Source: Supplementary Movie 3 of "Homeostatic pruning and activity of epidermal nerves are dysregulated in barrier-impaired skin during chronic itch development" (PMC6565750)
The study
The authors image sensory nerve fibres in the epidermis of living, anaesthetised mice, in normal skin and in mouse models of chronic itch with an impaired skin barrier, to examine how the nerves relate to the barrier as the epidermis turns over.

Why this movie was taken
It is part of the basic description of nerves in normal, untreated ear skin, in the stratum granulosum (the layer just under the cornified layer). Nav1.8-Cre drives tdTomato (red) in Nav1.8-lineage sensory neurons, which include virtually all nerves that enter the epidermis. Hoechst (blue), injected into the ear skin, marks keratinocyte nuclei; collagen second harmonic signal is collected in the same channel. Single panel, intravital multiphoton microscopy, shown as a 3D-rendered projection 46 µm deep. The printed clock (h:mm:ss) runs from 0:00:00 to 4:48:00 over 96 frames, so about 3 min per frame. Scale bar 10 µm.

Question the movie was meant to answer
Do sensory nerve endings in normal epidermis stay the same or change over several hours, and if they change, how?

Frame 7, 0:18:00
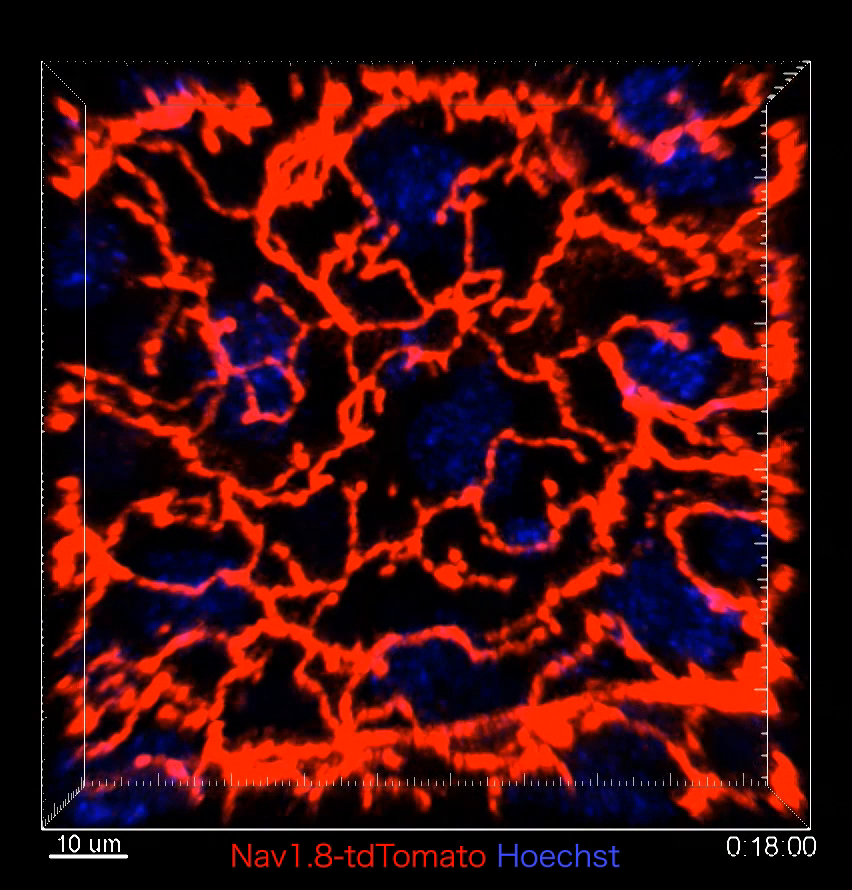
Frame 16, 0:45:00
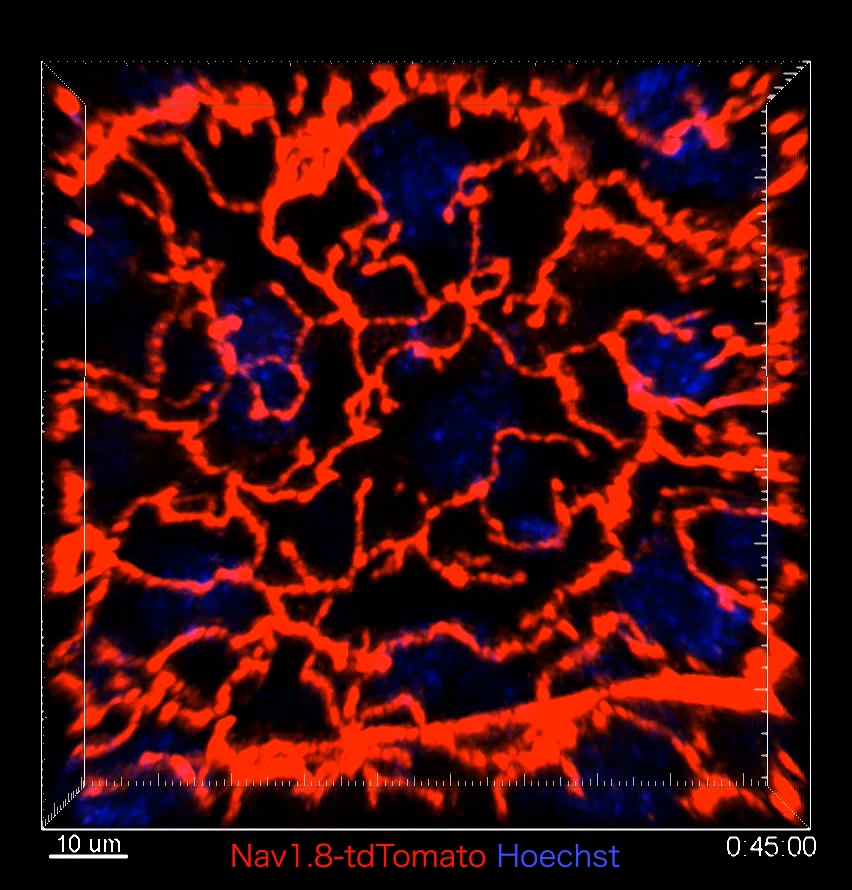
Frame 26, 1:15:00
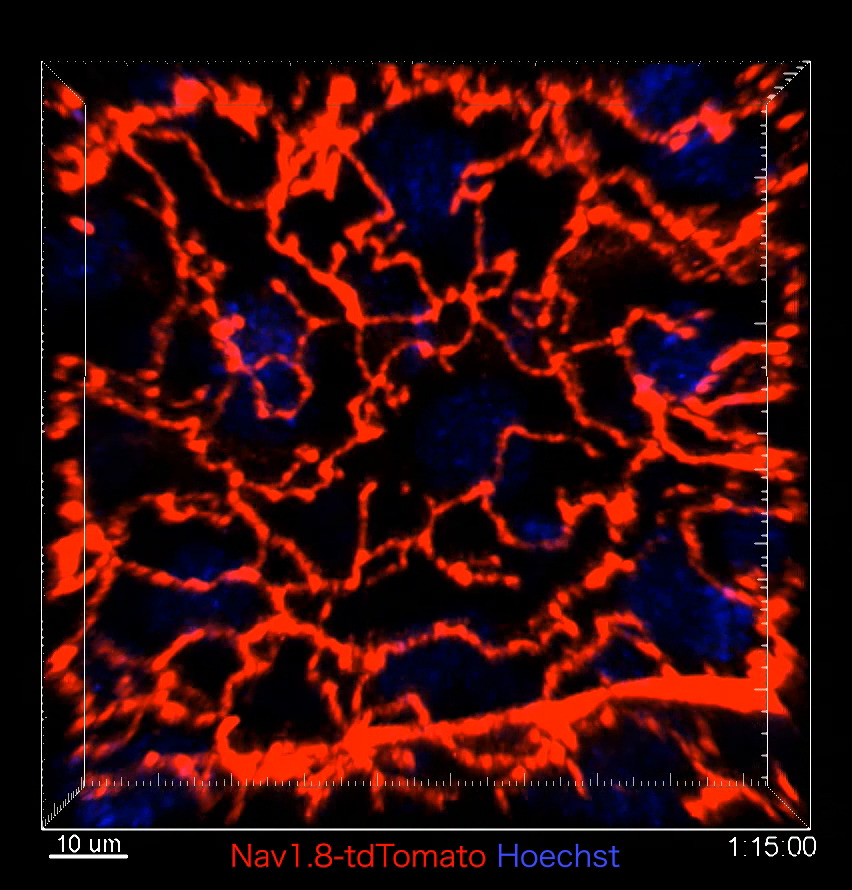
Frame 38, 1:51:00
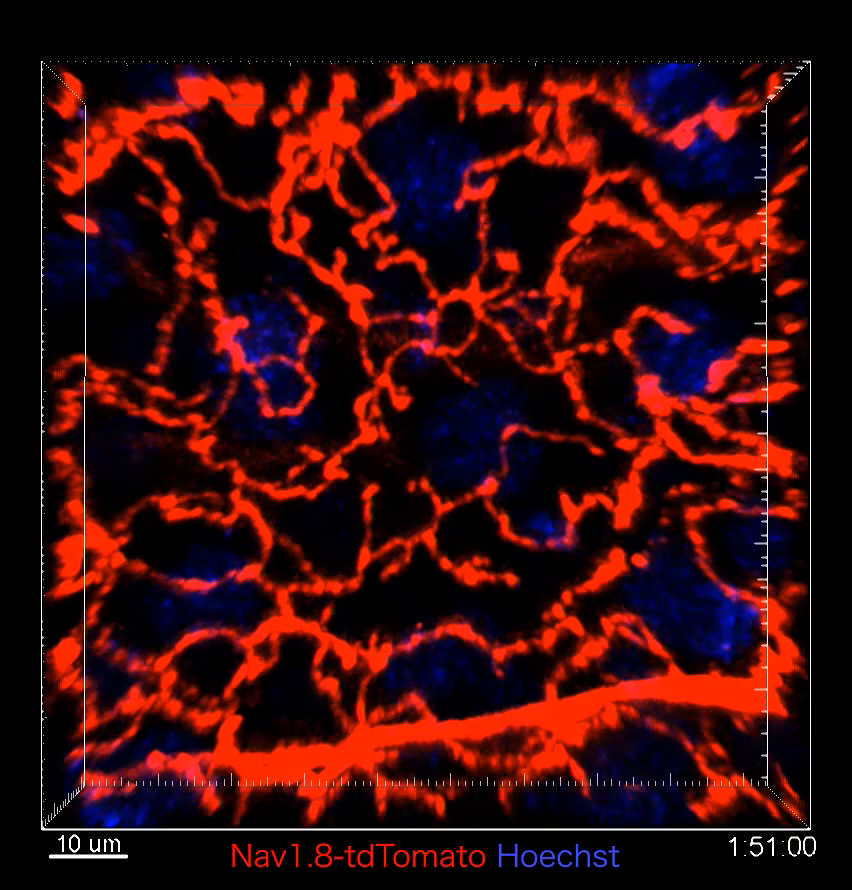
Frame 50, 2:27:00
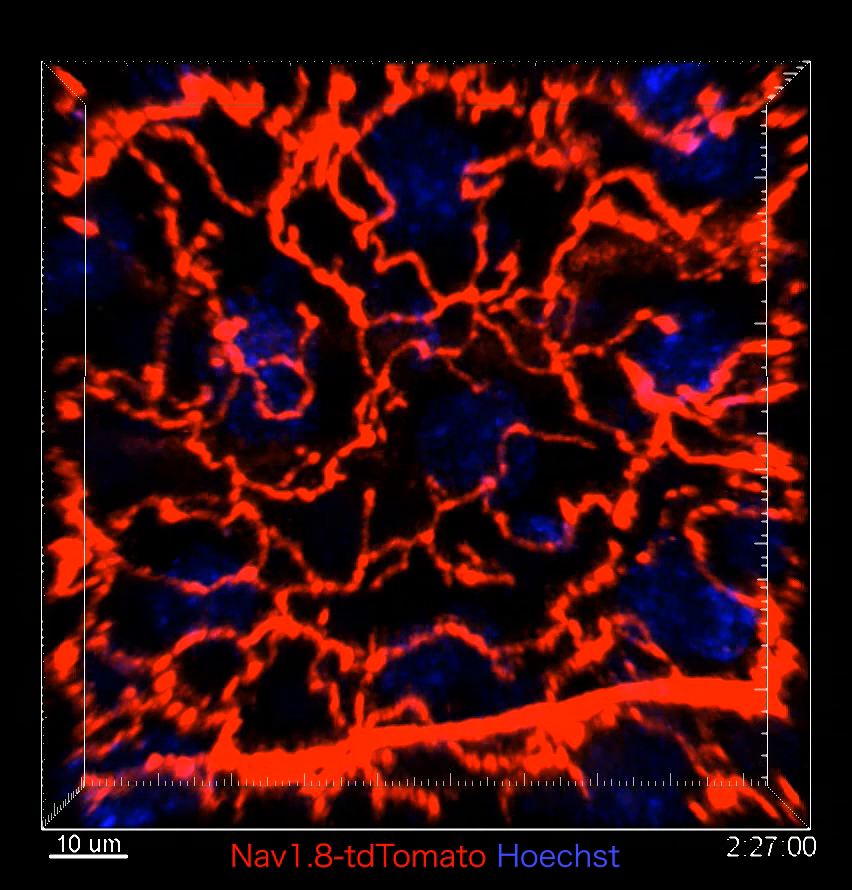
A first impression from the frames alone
One ending seems to alternate between a blunt bulb and an extended process about every 80-95 min. Seen: this ending is blunt at about 0:18-0:39 and extended over the nucleus at 0:45-1:15. It is swollen at 1:45-1:54 and drawn out along the lower border at about 2:09-2:33. It is a rounded bulb at 3:03-3:39, spread and tapered at about 3:54-4:36, and more rounded again at 4:48. The notes record these as separate changes of state, but in order they resemble repeated cycles at one site. Inference: a local grow-stall-retract cycle, such as cytoplasm collecting in the tip and then being spent on extension, would be more specific than random exploration. The period rests on about three cycles of one ending, judged by eye from sampled frames. A slow focus oscillation or chance could give the same sequence.

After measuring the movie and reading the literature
A nerve ending switches branches but shows no rhythm
A skin nerve ending that seemed to pulse between bulb and thread about every hour and a half in fact swapped its blunt tip once for a new thin branch, and then kept that branch while swellings came and went along it with no detectable regular beat.

The proposed cycle is not there as far as this movie can show; three-dimensional tip length and bulb volume, the decisive tests, cannot be measured from a saturated projection.

The ending to the right of the right-hand nucleus does change shape. For 39 minutes it is a blunt knob. In frames 14-18 a thin process emerges from the underside of its neck while the knob shrinks, and the knob is gone by frame 22. The tip covers about 6 um in 12 minutes in projection; neighbouring fibres drift about 0.5 um the other way, so this is not drift. The process then persists for four hours and the knob does not return. The reader's first 'blunt' and 'extended' states are therefore two branches and not two phases of one tip.

Later 'bulbs' are swellings on that process: one brief (frames 36-38), one broad (about frames 59-80). The drawn-out look at 2:09-2:33 coincides with contact or overlap with neighbouring fibres.

Width was traced in every frame from 17 to 96 at three levels. Two prominent peaks give one interval, 93 minutes, which does fit the claim. But autocorrelation at 78-96 minutes is about -0.17 (p 0.94-0.97) and spectral power is ordinary (p 0.20-0.38), while an injected rhythm is found. A dominant rhythm would be caught 97% of the time, a weak one 35%; noise alone gives such an interval in 28% of runs. Zero of 40 other sites here and zero of 40 in Movie 4 show the rhythm; injected at half the variance it is found at 30 of 40 sites of this movie. Also against me: width follows nuclear brightness on slow trends (r=0.73), though not frame to frame, so part of the broad swelling may be optical.

The best reading, about 85%, is irregular remodelling: one branch replacement, then calibre changes. Cause and mechanism are untested; the width traces show no tip-to-shaft trade-off.

Calibre swellings that travel, inflate and deflate are known in zebrafish skin axons (PMC11661087), and leaving a pause by branching is known in cultured Aplysia growth cones (PMC4870373). The source paper reports extension and retraction from what appears to be this field; single traces in its Fig. 3c jump several micrometres in a few minutes, so the burst is not unusual. Its Supplementary Fig. 3 holds static images. What remains is one branch switch in one ending, of low interest.

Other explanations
1) Local grow-stall-retract cycle of about 80-95 min: 0.05. For: two peaks 93 min apart. Against: autocorrelation is negative at that lag, the process is not seen to retract to its origin, the first 'blunt' state is a different branch, and noise gives such an interval in 28% of runs.
2) Focus, brightness or drift as main cause: 0.05; a minor part in the slow rise is likely. For: r=0.73 with nucleus blue on slow trends. Against: no frame-scale correlation; drift during the switch opposes the growth.
3) Two fibres at different depths read as one: 0.05 for the main sequence, likely at frames 47-60 on the lower border. No depth data to settle it.
4) Cytoplasm stored in the tip and spent on extension (a mechanism, not exclusive of the above): untested as volume. Distal and proximal widths show no trade-off (raw r=-0.16, high-pass 0.01).

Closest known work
Nearest: PMC6565750 (source, opened): same movie, extension and retraction of endings. PMC11661087 (opened): zebrafish touch-sensory skin axons show travelling pearls, focal inflation and deflation, and widening over minutes to under 2 h. Same kind of calibre change; differs in species, embryonic stage, and proximal segments. PMC4870373 (opened): large paused Aplysia growth cones exit the pause by branching or retract; same sequence, in culture. PMC4353455 (opened): cultured growth cones oscillate in shape, mean period 30 min. PMC11706780 (abstract only): membrane mechanics and axon pearling. Left as new: at most one adult mouse epidermal ending in which a new branch replaces a blunt tip.

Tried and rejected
Fixed-path kymograph and straight-axis tracker lost the moving process; replaced by least-cost ridge tracing at three levels. The trunk control in a check left its fibre and was dropped. Tip tracking fails after frame 18 at the higher levels, so no later tip-length trace is claimed. Earlier idea that the burst speed was unusual: dropped after Fig. 3c.

